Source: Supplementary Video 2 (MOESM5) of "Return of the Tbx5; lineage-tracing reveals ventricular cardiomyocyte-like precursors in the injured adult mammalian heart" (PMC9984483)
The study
The authors use a mouse line, and embryonic stem cells carrying the same transgene, to label cells that have expressed the heart transcription factor Tbx5. They follow labelled cells in cardiac differentiation cultures and in adult hearts after injury, and compare them with embryonic and postnatal heart cells.

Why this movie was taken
It accompanies the supplementary figure panel that tests the lineage-tracing transgene on embryonic cardiac cells in an ex vivo setting. The genotype is BAC Tbx5-CreERT2; Rosa26R-eYFP: where Tbx5 is expressed, tamoxifen-activated Cre switches on YFP permanently, in the cell and its descendants. Green is therefore taken to be YFP, marking Tbx5-lineage cells; unlabelled tissue is not visible. Single fluorescence panel, 331 frames (about 218 distinct), 720 x 480 pixels. Two videos share the same caption, and how they differ is not stated. Embryonic stage, exact preparation, tamoxifen dosing, orientation, frame interval, playback speed and scale are not given in the available text.

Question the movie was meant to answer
Where are the Tbx5-lineage (YFP-labelled) cells in this ex vivo preparation, and what, if anything, do they do during the recording?

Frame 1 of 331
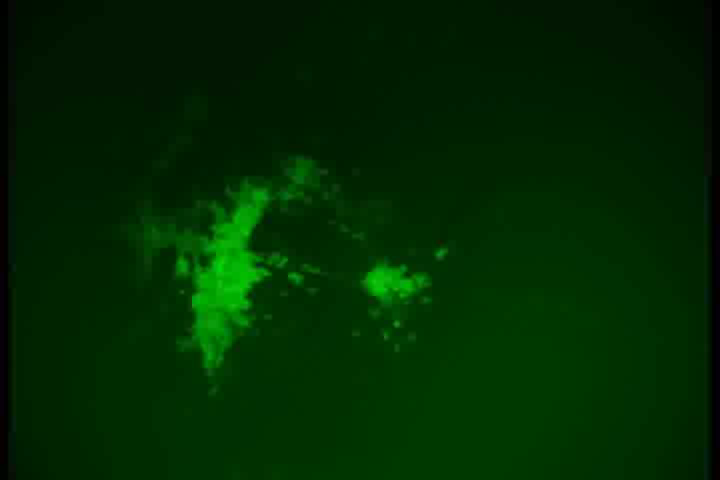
Embryonic heart cells that expressed Tbx5 while tamoxifen was present carry the YFP label here. Tamoxifen lets CreERT2 enter the nucleus and excise the stop cassette at Rosa26, so YFP stays on in the cell and its descendants even if Tbx5 is later silenced. The signal therefore records past Tbx5 expression, not current levels. In other work, Tbx5 acts with Gata4 and Nkx2-5 to drive cardiac genes, and cells labelled through Tbx5 in the early mouse embryo contribute to the left ventricle, the septum between the ventricles and the atria (PMC12811143). Many are cardiomyocytes, which can beat spontaneously ex vivo through calcium-triggered sarcomere shortening.

At the start, the lineage cells form one large, dense, tapering territory and a smaller compact cluster, with small groups and possibly single labelled cells scattered between and around them. The gap almost certainly holds unlabelled tissue, either Tbx5-negative or cells in which Cre did not recombine: the companion transmitted-light video, apparently of the same piece, shows continuous tissue there. The ragged borders fit mosaic recombination or mixing with unlabelled neighbours. The fainter flanking signal may be thinner or out-of-focus tissue. Chamber identity cannot be assigned, and one frame cannot show beating; repeated inward movement of cells toward one focus, in either territory, would be the evidence for it.

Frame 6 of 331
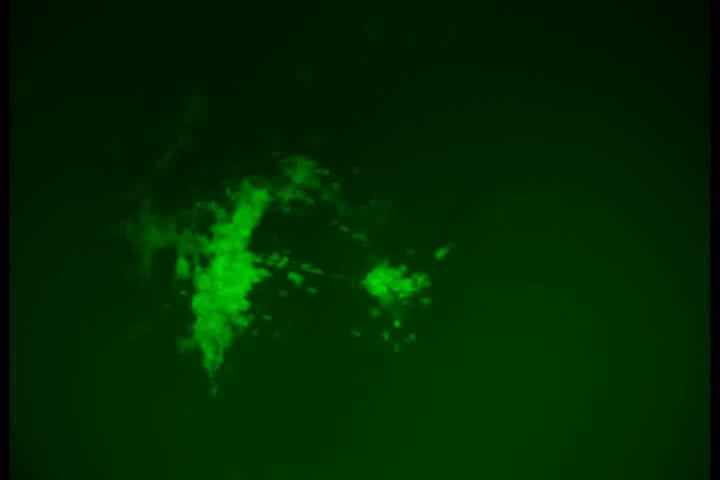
The large Tbx5-lineage territory is contracting as the recording opens. By frame 6 its upper and lower parts have been drawn toward each other, the fainter flanking cells are pulled toward it from one side, and the rows of small cells leading to the compact cluster are pulled in from the other. Each moves only about a tenth of a small cell's length, so the beat is easy to miss by eye. The territory already looks partly drawn in at frame 1, but that frame is too coarsely encoded to time the onset.

Movement toward one point from several sides is what muscle shortening produces; drift of the preparation or a focus change would not pull opposite ends in opposite directions. In embryonic myocardium such a shortening follows calcium entry and release from the sarcoplasmic reticulum, although calcium is not reported here. The compact cluster does not clearly move with it. The crisper grain inside both territories is the video encoding settling, not new YFP or cell rearrangement.

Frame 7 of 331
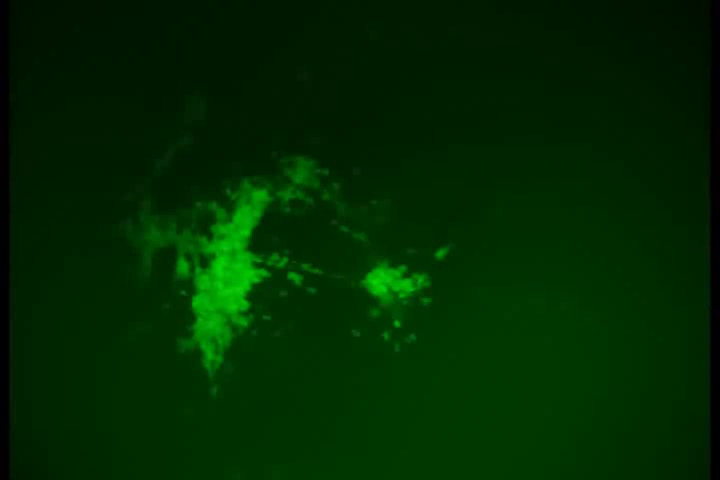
The large Tbx5-lineage territory is still contracted one frame later, and slightly more tightly. Its upper and lower parts, the flanking tissue and the rows of small cells remain displaced toward its middle, so this step belongs to the shortening phase of the beat and not to a pause. The compact cluster does not join in by any clear amount.

Part of the extra displacement, and the slight change in sharpness, may come from the encoder refreshing the whole picture at this frame, so the step cannot be used to measure how fast the muscle shortens. YFP brightness does not report the beat either, because the recombined reporter does not follow calcium or voltage; the labelled cells reveal it only by moving.

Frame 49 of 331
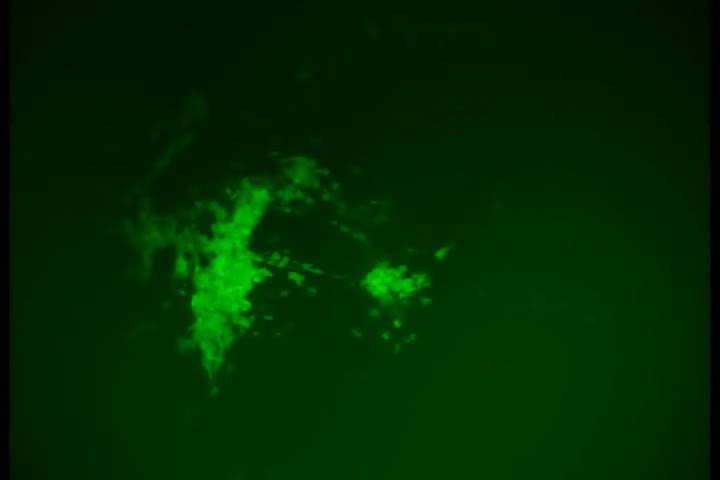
The large Tbx5-lineage territory relaxes, beats once more and relaxes again over this interval. It has let go by about frame 10, lies still for some twenty frames, shortens from about frame 33 to a peak at frame 36, and is back near resting length by about frame 40, so it is relaxed at frame 49. At the peak its upper and lower parts approach each other by roughly 1.5% of the distance between them. The nearby rows of small cells are tugged inward and return, while the compact cluster keeps its place.

The beat takes about seven frames and the pause is about three times as long, as expected when calcium is cleared quickly and the tissue then waits for its next trigger. The upper part, lower part and flank start within about a frame of each other, so the cells are probably electrically coupled, which in embryonic myocardium is through gap junctions. Recoil to the same positions also shows that this is elastic shortening and not cell migration.

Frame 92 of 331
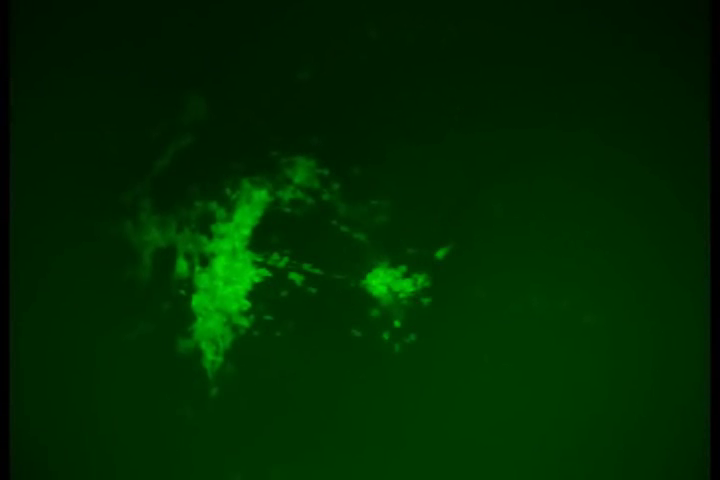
The large Tbx5-lineage territory keeps a steady rhythm. It beats once in this interval, starting at about frame 62 and peaking at frame 65, about 29 frames after the previous peak, then stays relaxed until the next beat is just beginning at frame 92. Again the cells converge on a focus near the middle of the territory and recoil, and the nearest small cells of the rows are pulled toward it and released.

A regular interval fits an intrinsic pacemaker, since embryonic mouse hearts explanted into culture beat spontaneously and regularly (PMC9866089), though outside pacing is not excluded by the available description. Which cells set the rhythm cannot be told: the pacemaker may lie among unlabelled cells. The label neither spreads nor noticeably fades across the beat, so it continues to mark the same lineage cells.

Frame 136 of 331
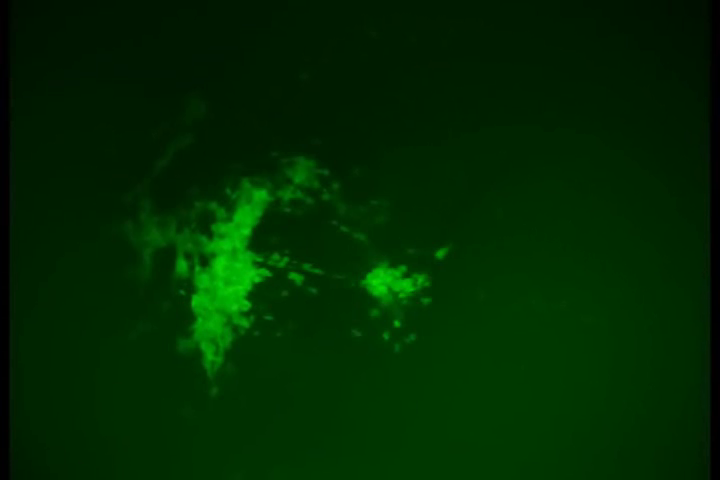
The large Tbx5-lineage territory beats twice in this interval, reaching its tightest near frames 97 and 125, and is relaxed again at frame 136. The same parts move in together each time and no separate patch twitches out of step, so the labelled muscle there behaves as one coupled unit. Isolated, unsynchronised firing, as can happen when embryonic myocardium loses gap-junction coupling, is not seen. These two beats look flatter-topped and smaller than the previous two, which may only reflect how the frames were sampled or encoded.

Several small labelled cells or groups are elongated and lie in rows running from the large territory toward the compact cluster, and each beat pulls the rows nearly along their own length. They probably follow the grain of the tissue, such as aligned muscle, and so lie along a line of pull. Descendants of one recombined cell strung out along that grain, or separately recombined neighbours, could both produce such rows. Their shape and passive movement cannot identify them as cardiomyocytes or conduction cells.

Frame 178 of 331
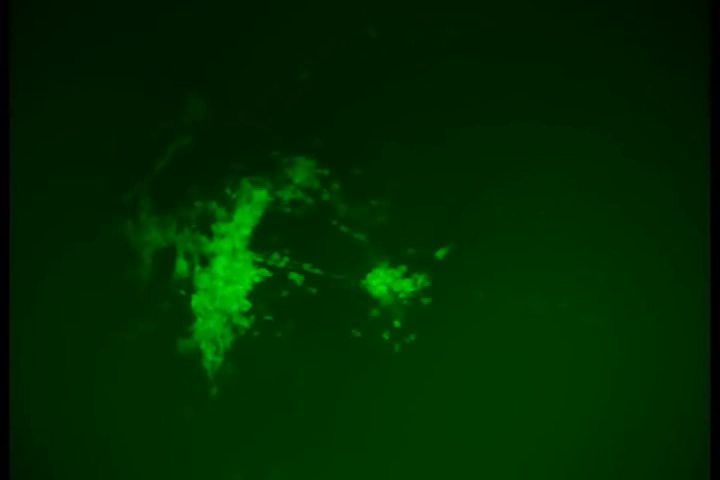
The large Tbx5-lineage territory beats once more, near frame 154, and is relaxed at frame 178. About 29 frames again separate this beat from the last, so the rhythm stays regular past the middle of the recording. Repeated return to the same resting positions argues against sustained contracture and against slow drift of the preparation.

The pull weakens with distance along the rows: small cells beside the territory are drawn in most, those farther out less, and the compact cluster hardly at all. The tissue between must therefore be stretched a little with every beat, as unlabelled tissue anchored to its surroundings would be when a contracting patch tugs on it. The cluster shows no beat of its own, so its cells are either not contractile, not excited by this wave, or held in place by their attachment. The YFP pattern persists without detectable gain, loss or migration of labelled cells.

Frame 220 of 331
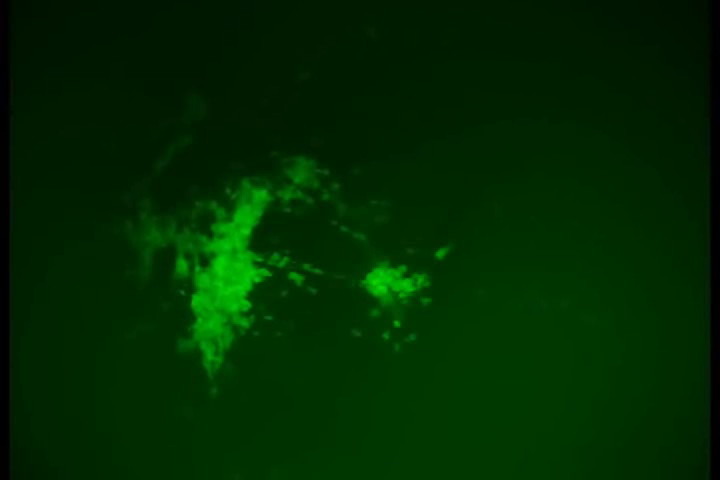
The large Tbx5-lineage territory contracts twice in this interval, at about frames 183 and 212, and has nearly returned to resting length at frame 220. The rhythm still holds at about 29 frames per beat, and the cells again converge on the middle of the territory while the compact cluster stays put.

The persistent beat shows that at least part of this tissue is alive, excitable and able to clear calcium between contractions. The label adds that cell membranes are mostly intact: the Rosa26 YFP reporter is a soluble protein, so a cell that ruptured would be expected to lose its signal quickly, and even the small isolated cells, where a loss would be easiest to notice, stay labelled. Whether the shortening comes from the YFP-labelled cells themselves or from unlabelled cells mixed among them is not shown, although the focus lies within the densest label.

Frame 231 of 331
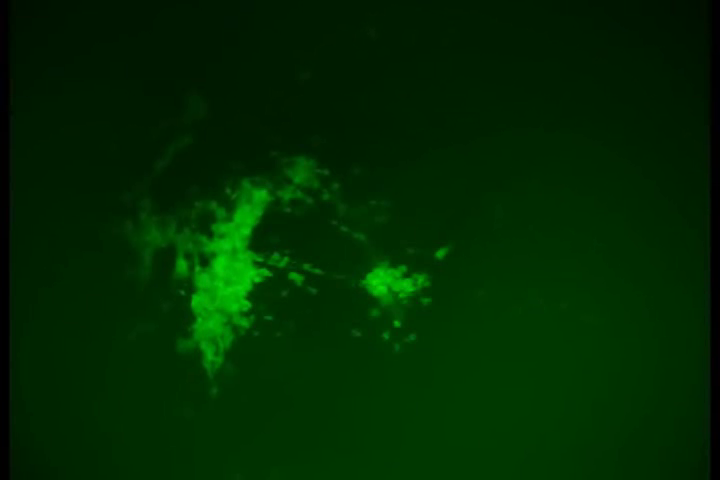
The Tbx5-lineage tissue rests between beats over this short interval. The large territory finishes its slow return to resting length and then holds it, and the rows, the compact cluster and the isolated, elongated labelled cell or small group just beyond the cluster all keep their positions.

This is the pause of a regular rhythm: the last beat peaked at frame 212, and at about 29 frames per beat the next is not yet due at frame 231. In relaxing embryonic myocardium calcium is pumped back into the sarcoplasmic reticulum and out of the cell, so sarcomeres lengthen and neighbouring tissue recoils. The outlying cell has also kept its place during the earlier beats, so the pull of the territory does not reach that far.

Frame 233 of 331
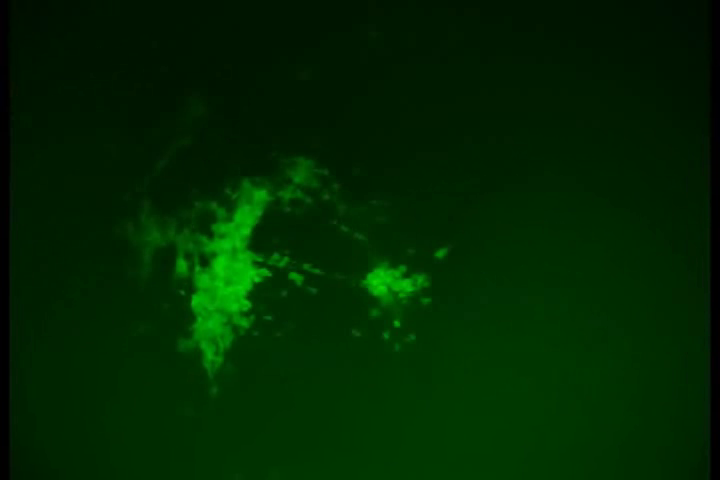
The Tbx5-lineage tissue stays relaxed across these frames, in the pause before the next beat. The large territory, the compact cluster, the outlying elongated cell or group and the small cells below the cluster keep their positions, so no contraction or local twitch begins.

Much of the picture dims abruptly here, the labelled cells together with much of the cell-free-looking background. That pattern points to a change in illumination, camera exposure or encoding and not to cells losing YFP: a stable fluorescent protein would not be expected to fall in many separate cells at once over so few frames, and the cell outlines stay intact. It is not a contraction either, since dimming without displacement is not shortening.

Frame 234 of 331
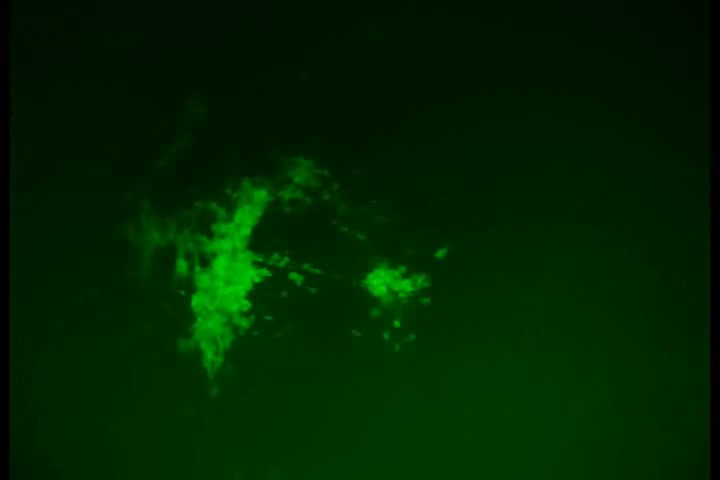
The Tbx5-lineage tissue does not contract in this single-frame step. The large territory keeps its tapering outline, and the compact cluster, the elongated cell or group beyond it and the small labelled cells below keep their spacing, so the tissue is still in its pause between beats.

The dimming of the previous frame continues and leaves the bright cells about 6% dimmer than at frame 231, with the background reduced as well. The faintest strands between the territories lose contrast with it and look less distinct. Because the change is shared with the background, it does not show YFP loss or a broken cell connection, but it does make weakly labelled cells harder to see from here on.

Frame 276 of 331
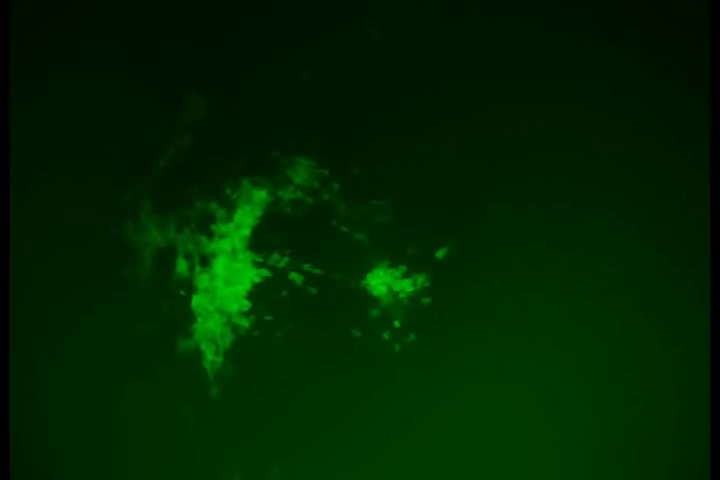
The large Tbx5-lineage territory beats twice in this interval, at about frames 241 and 269, and is still finishing its relaxation at frame 276. The rhythm is unchanged by the dimming, which supports the view that the dimming was instrumental and not a change in the cells. The faint flanking tissue and strands stay weaker in contrast than before it.

Shortening is quicker than recovery: the territory tightens in about three frames and takes several more to lengthen, as expected if calcium release is abrupt and its removal slower. The distribution of label is also informative. It is dense inside the large territory, where the contraction is focused, and drops to scattered cells over a short distance at its edge. Fewer Tbx5-expressing cells beyond the edge, patchy recombination, mixing with unlabelled neighbours or tissue thickness could each cause this drop, and without a Tbx5 stain they cannot be separated.

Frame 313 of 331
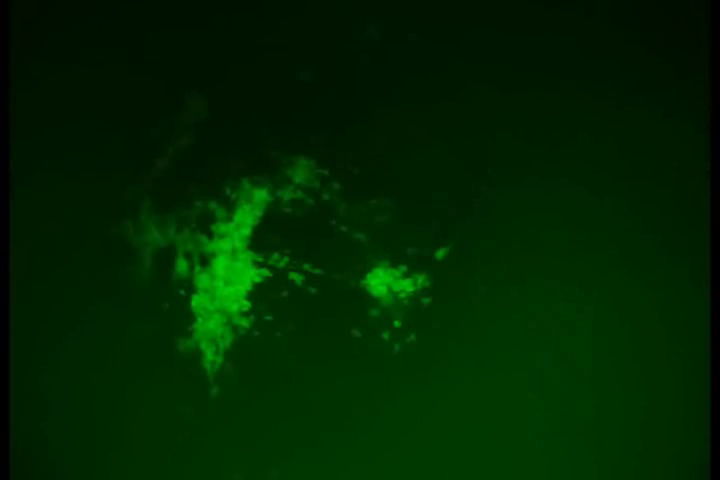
The large Tbx5-lineage territory beats once more, at about frame 298, 29 frames after the last beat, and is relaxed again at frame 313. Its parts converge and recoil as before, while the compact cluster and the elongated cell or group beyond it stay in place. Near the end of the recording the tissue therefore remains excitable and its rhythm steady.

For the lineage tracer, this places the label in beating tissue, which fits a cardiac lineage, but it does not establish how faithfully the label reports Tbx5. CreERT2 that leaks into the nucleus without tamoxifen, or BAC expression outside the normal Tbx5 domain, could also recombine Rosa26. A no-tamoxifen control and a Tbx5 stain would test these separately. No brightly labelled cells appear in the dim area beyond the outlying cell, which in the companion transmitted-light video lies outside the tissue edge.

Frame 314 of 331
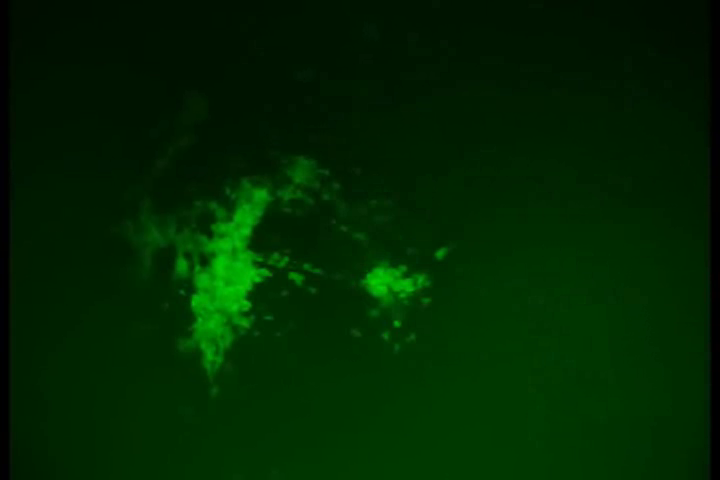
The Tbx5-lineage tissue is relaxed in this single-frame step. The large territory, the compact cluster and the elongated cell or group beyond it keep their shapes and spacing, so the step falls in the pause after the beat at about frame 298.

The only change is a slight shift in the diffuse glow beyond the outlying cell, with the blocky pattern of video compression. It is not newly recombined cells, since YFP must be transcribed, translated and matured before a cell becomes visible. The glow is also strongest away from the labelled territories, which fits uneven illumination or autofluorescence better than YFP leaking from them.

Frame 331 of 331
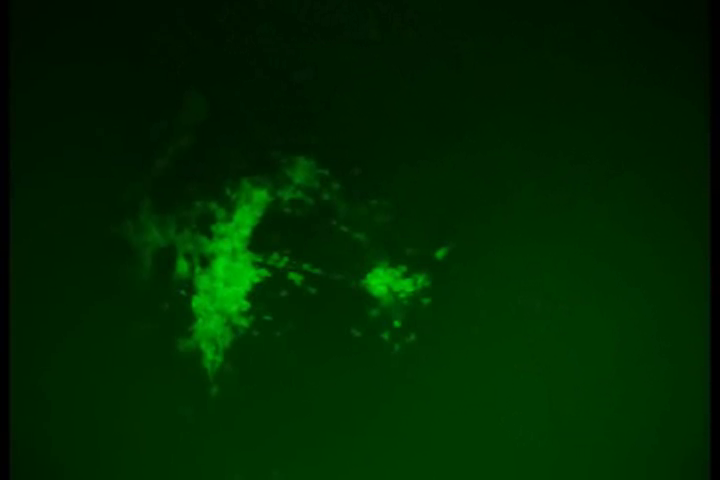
The large Tbx5-lineage territory beats one last time, tightest at about frame 327, and the recording ends while it is still partly contracted. Its upper and lower parts, the flank and the nearest rows of small cells remain drawn toward its middle at frame 331, while the compact cluster and the outlying elongated cell or group keep their places.

Across the movie, twelve beats recur about every 29 frames. They are confined to the large territory and the tissue it tugs, with no detectable migration or lasting change in which cells are labelled. This supports stable YFP labelling in living, rhythmically contracting embryonic heart tissue, probably including labelled cardiomyocytes. It does not show which labelled cells generate force, nor whether the quiet cluster is unexcited, non-contractile or simply held in place; a calcium recording with troponin staining would separate these.

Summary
In this system, Tbx5-expressing embryonic heart cells make CreERT2. Tamoxifen lets it enter the nucleus and recombine Rosa26, so the cell and its descendants keep making YFP even if Tbx5 is later silenced. The label therefore records past Tbx5 expression and does not report calcium, voltage or current Tbx5.

The lineage cells form a dense, tapering territory and a smaller compact cluster, with scattered cells between and around them. The large territory beats throughout: twelve contractions peak near frames 7, 36, 65, 97, 125, 154, 183, 212, 241, 269, 298 and 327, about 29 frames apart. In each, cells converge on a focus near its middle, with its upper and lower parts approaching by about 1.5% of the distance between them, and then recoil. Each beat lasts about seven frames, and the tissue rests between beats. Nearby rows of small cells are tugged inward, less with distance, while the compact cluster hardly moves. No cell clearly gains or loses label, divides or migrates. A lasting dimming at frames 232–234 affects label and background together and is instrumental. Times can be given only as frames, so the true heart rate is unknown.

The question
The movie answers most of it. YFP-labelled cells lie in two territories, with scattered, partly aligned cells between them and fainter labelled tissue flanking the larger one; frames 1 and 92 show this. The large territory contracts rhythmically, by movements of only about a tenth of a small cell's length, which frames 36 and 49 contrast as contracted and relaxed. The companion transmitted-light video, apparently of the same piece, shows beating centred on nearly the same spot, every 13 frames or so; the two rates cannot be compared without playback speeds. Chamber and cell type cannot be assigned without markers, although regular beating fits cardiomyocytes. Faithful reporting of Tbx5 is untested here, because there is no Tbx5 stain or no-tamoxifen control.

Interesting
1. Contraction is focused inside the densest label, while the smaller labelled cluster hardly moves. Labelled cells may generate the force in one place and be non-contractile, unexcited or held in place in the other. The difference in movement is clear; its cause is a guess. A calcium dye, pacing and troponin staining would test it.

2. Several labelled cells between the territories are elongated and lie in rows that the beat pulls nearly along their length. They may follow aligned, unlabelled muscle or be strung-out descendants of one cell. The alignment is fairly clear, but its cause is not. Multicolour clonal labelling with sarcomere, endothelial and conduction-cell stains would test it.

3. Dense label gives way to scattered cells over a short distance. This could mark a Tbx5 expression boundary, mixing with unlabelled neighbours, patchy recombination or a change in tissue thickness. The pattern is clear; its meaning is not. Optical sectioning with Tbx5 staining, a tamoxifen dose series and a no-tamoxifen control would help separate these.

